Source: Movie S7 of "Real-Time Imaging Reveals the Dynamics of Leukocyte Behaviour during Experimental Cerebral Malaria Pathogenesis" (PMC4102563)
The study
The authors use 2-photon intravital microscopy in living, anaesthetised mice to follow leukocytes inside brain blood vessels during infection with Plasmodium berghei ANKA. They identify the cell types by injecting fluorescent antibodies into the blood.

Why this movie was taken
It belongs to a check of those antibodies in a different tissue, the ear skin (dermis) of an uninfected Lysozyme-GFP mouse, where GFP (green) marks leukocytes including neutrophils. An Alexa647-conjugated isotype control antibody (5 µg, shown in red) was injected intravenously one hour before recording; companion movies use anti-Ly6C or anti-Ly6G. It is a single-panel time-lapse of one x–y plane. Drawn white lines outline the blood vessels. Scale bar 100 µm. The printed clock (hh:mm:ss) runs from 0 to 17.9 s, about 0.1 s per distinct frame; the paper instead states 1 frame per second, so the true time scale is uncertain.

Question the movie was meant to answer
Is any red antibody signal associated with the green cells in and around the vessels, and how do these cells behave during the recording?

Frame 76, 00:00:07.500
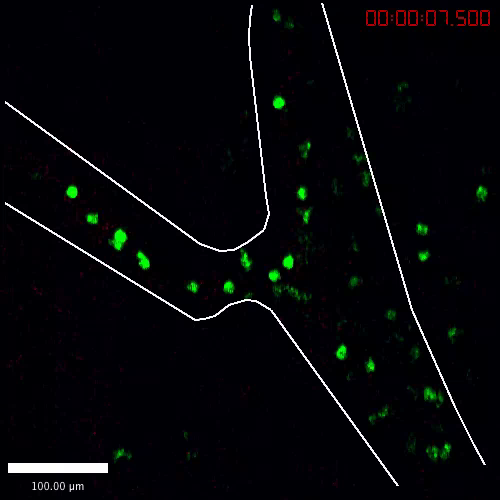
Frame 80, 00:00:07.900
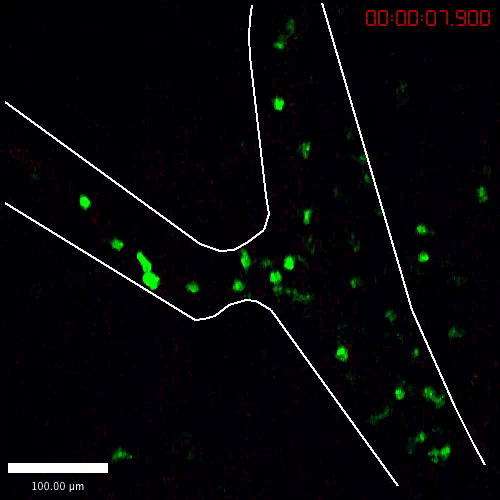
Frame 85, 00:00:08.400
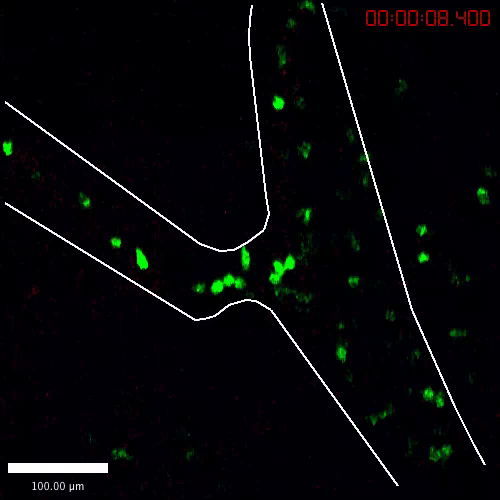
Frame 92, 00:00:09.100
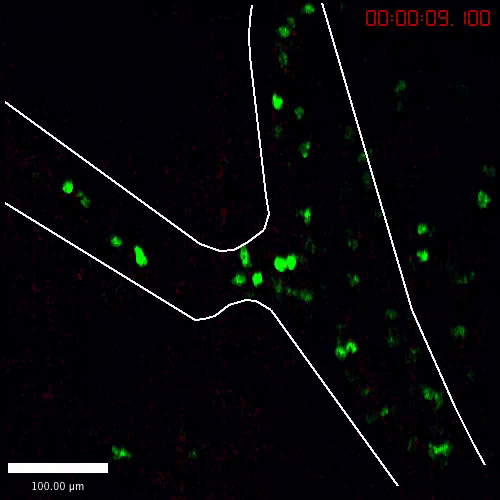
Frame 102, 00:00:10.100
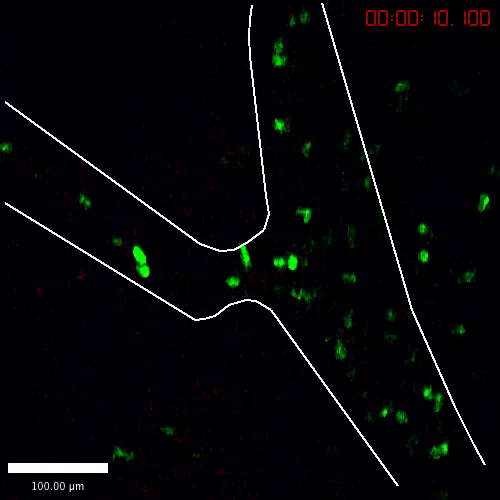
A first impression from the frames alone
The same spot in the upper limb holds two bright leukocytes in succession. Seen: a bright cell holds here from about frame 72-76 to 98 and then leaves. From about frame 125-128 another bright cell stops within a few micrometres of the same place and stays to the end, more than 50 frames. The first had gone before the second arrived, so a resident leukocyte acting as a catcher cannot explain the reuse. Inference: a local endothelial feature, such as ligand-rich junctions, a pericyte gap, a low-shear pocket, or a deposited membrane or chemokine trail, may define the site. Chance is possible because the rolling lane is narrow.

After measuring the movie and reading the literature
Two cells pause at one spot, probably chance
In a small skin vein of an uninfected mouse, two white blood cells stop one after the other within about 3 micrometres of the same point, but with nine stops along this short lane such a match is not clearly more than chance.

Neutrophils in resting skin venules roll along the wall and sometimes pause. Do two pauses at one spot show that the wall there is special? The tests that would settle it (labelled adhesion molecules, junctions or pericytes, flow, depth) cannot be run on this movie.

What is seen: two cells, one site, one movie. The file is a 180-frame recording shown twice. A bright cell rolls slowly down the upper limb, stops by frame 74 at (277.5, 102.3) and holds until frame 101, then leaves at about 20 µm per frame. Apart from brief passers-by the spot is empty for over 20 frames. A second slow roller stops at frame 129, 2.9 µm away, and stays to frame 180. Compact reference cells shift about 2 µm or less. The second cell does not keep the spot but moves about 8 µm upstream, against the arrows of Fig. 3D.

The inference of a special site is not supported. Nine stops lie in about 93 µm of this limb. Two sequential pairs fall within 3 µm against 1.3-1.7 expected (p=0.34-0.49); for long stops it is one against 0.15-0.26 (p=0.15-0.23). This replaces a flawed first test, in which one dim cell was counted twice. The side branch shows no excess.

Against this reading: some analysis choices give lower p, the lowest 0.027 of 72 uncorrected combinations; the pair taken alone gives 0.04-0.09, though it was picked after being seen; and a second reuse, 3.9 µm apart with a brief second stop, is visible in the side branch. The test would find a hot spot taking five of nine stops (power 0.93) but not one used twice (0.08). A weak preferred site is therefore untested, not excluded.

Another ordinary possibility is contact: a fast cell overtakes the second roller at frames 127-129, just as it stops. That is one event, and identities could be exchanged.

No reuse was confirmed in five other movies: dermal S8 and S9 have few stops, brain S2 and S3 gave none, and the S4 hit was a moving branched cell.

The paper uses this movie only as a staining control; its text and Fig. 3D give no stop positions. The nearest opened work shows second-wave neutrophils near first-wave sites on inflamed endothelium in vitro. What is left as new is a single anecdote in resting skin, of low interest unless longer recordings map many stops.

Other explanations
1. Local endothelial feature (ligand-rich junction, pericyte gap), about 20%. For: 2.9 µm match, both cells slow-roll before stopping, low p in some counts, the second side-branch reuse. Against: no consistent excess over chance; at least several bright cells cross below the site without a stop (19 signal intervals, which include the departing cell and may split or merge cells); the second cell creeps about 8 µm off. No marker. 
2. Flow or optical section, about 10%. For: mobile cells in this lane are slow and sharp mainly at y about 15-110 and run faster below, which concentrates stops. Against: no flow or depth data; overlaps with chance. 
3. Contact with a passing cell fixes the second, about 3%. For: at f127-129 a fast cell overtakes the slow roller as it goes from y 91 to 105, then it stays. Against: one event of two stops; identities could be exchanged at f128. 
4. Trail or priming by the first cell, about 2%, untested: site empty about 20 frames. 
5. Loop, drift or same cell twice: excluded as the cause.

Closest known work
Nearest opened: PMC10407253. Two neutrophil waves 5 min apart on TNF-treated endothelial monolayers; second-wave cells lie nearer first-wave sites than random dots. Same: later cells use places earlier cells used. Differs: in vitro, inflamed, many cells, transmigration. 
PMC8437435 (opened): junctional protrusions as transmigration hotspots, citing in vivo hotspots. Differs: exit sites, inflamed. 
PMC9827561 and PMC10503216 (abstract openings only): ICAM-1 heterogeneity; ICAM-2 and crawling against flow. 
PMC9672103 (abstract opening only): mast-cell-driven extravasation hotspots. 
Left as new: only one anecdotal two-cell reuse of a luminal spot in an uninflamed dermal venule; no print example found in title and abstract searches.

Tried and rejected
Repeated frames: file loops at 181, both stops lie in the first pass. Drift: small in compact references. Same cell twice: departure and arrival seen. My first clustering test was flawed for the upper lane: it split one dim cell into two stops, counted that as a pair, and narrowly missed the pair under study at 3 µm; replaced by a check. A check's lane-wide p values ignore timing and are not relied on. S4 automatic hit: rejected by eye. S8/S9 reuse: none. Brain runs in a check failed or were partial and were repeated. Side-branch stops come from an unedited automatic linker that can split or merge cells.

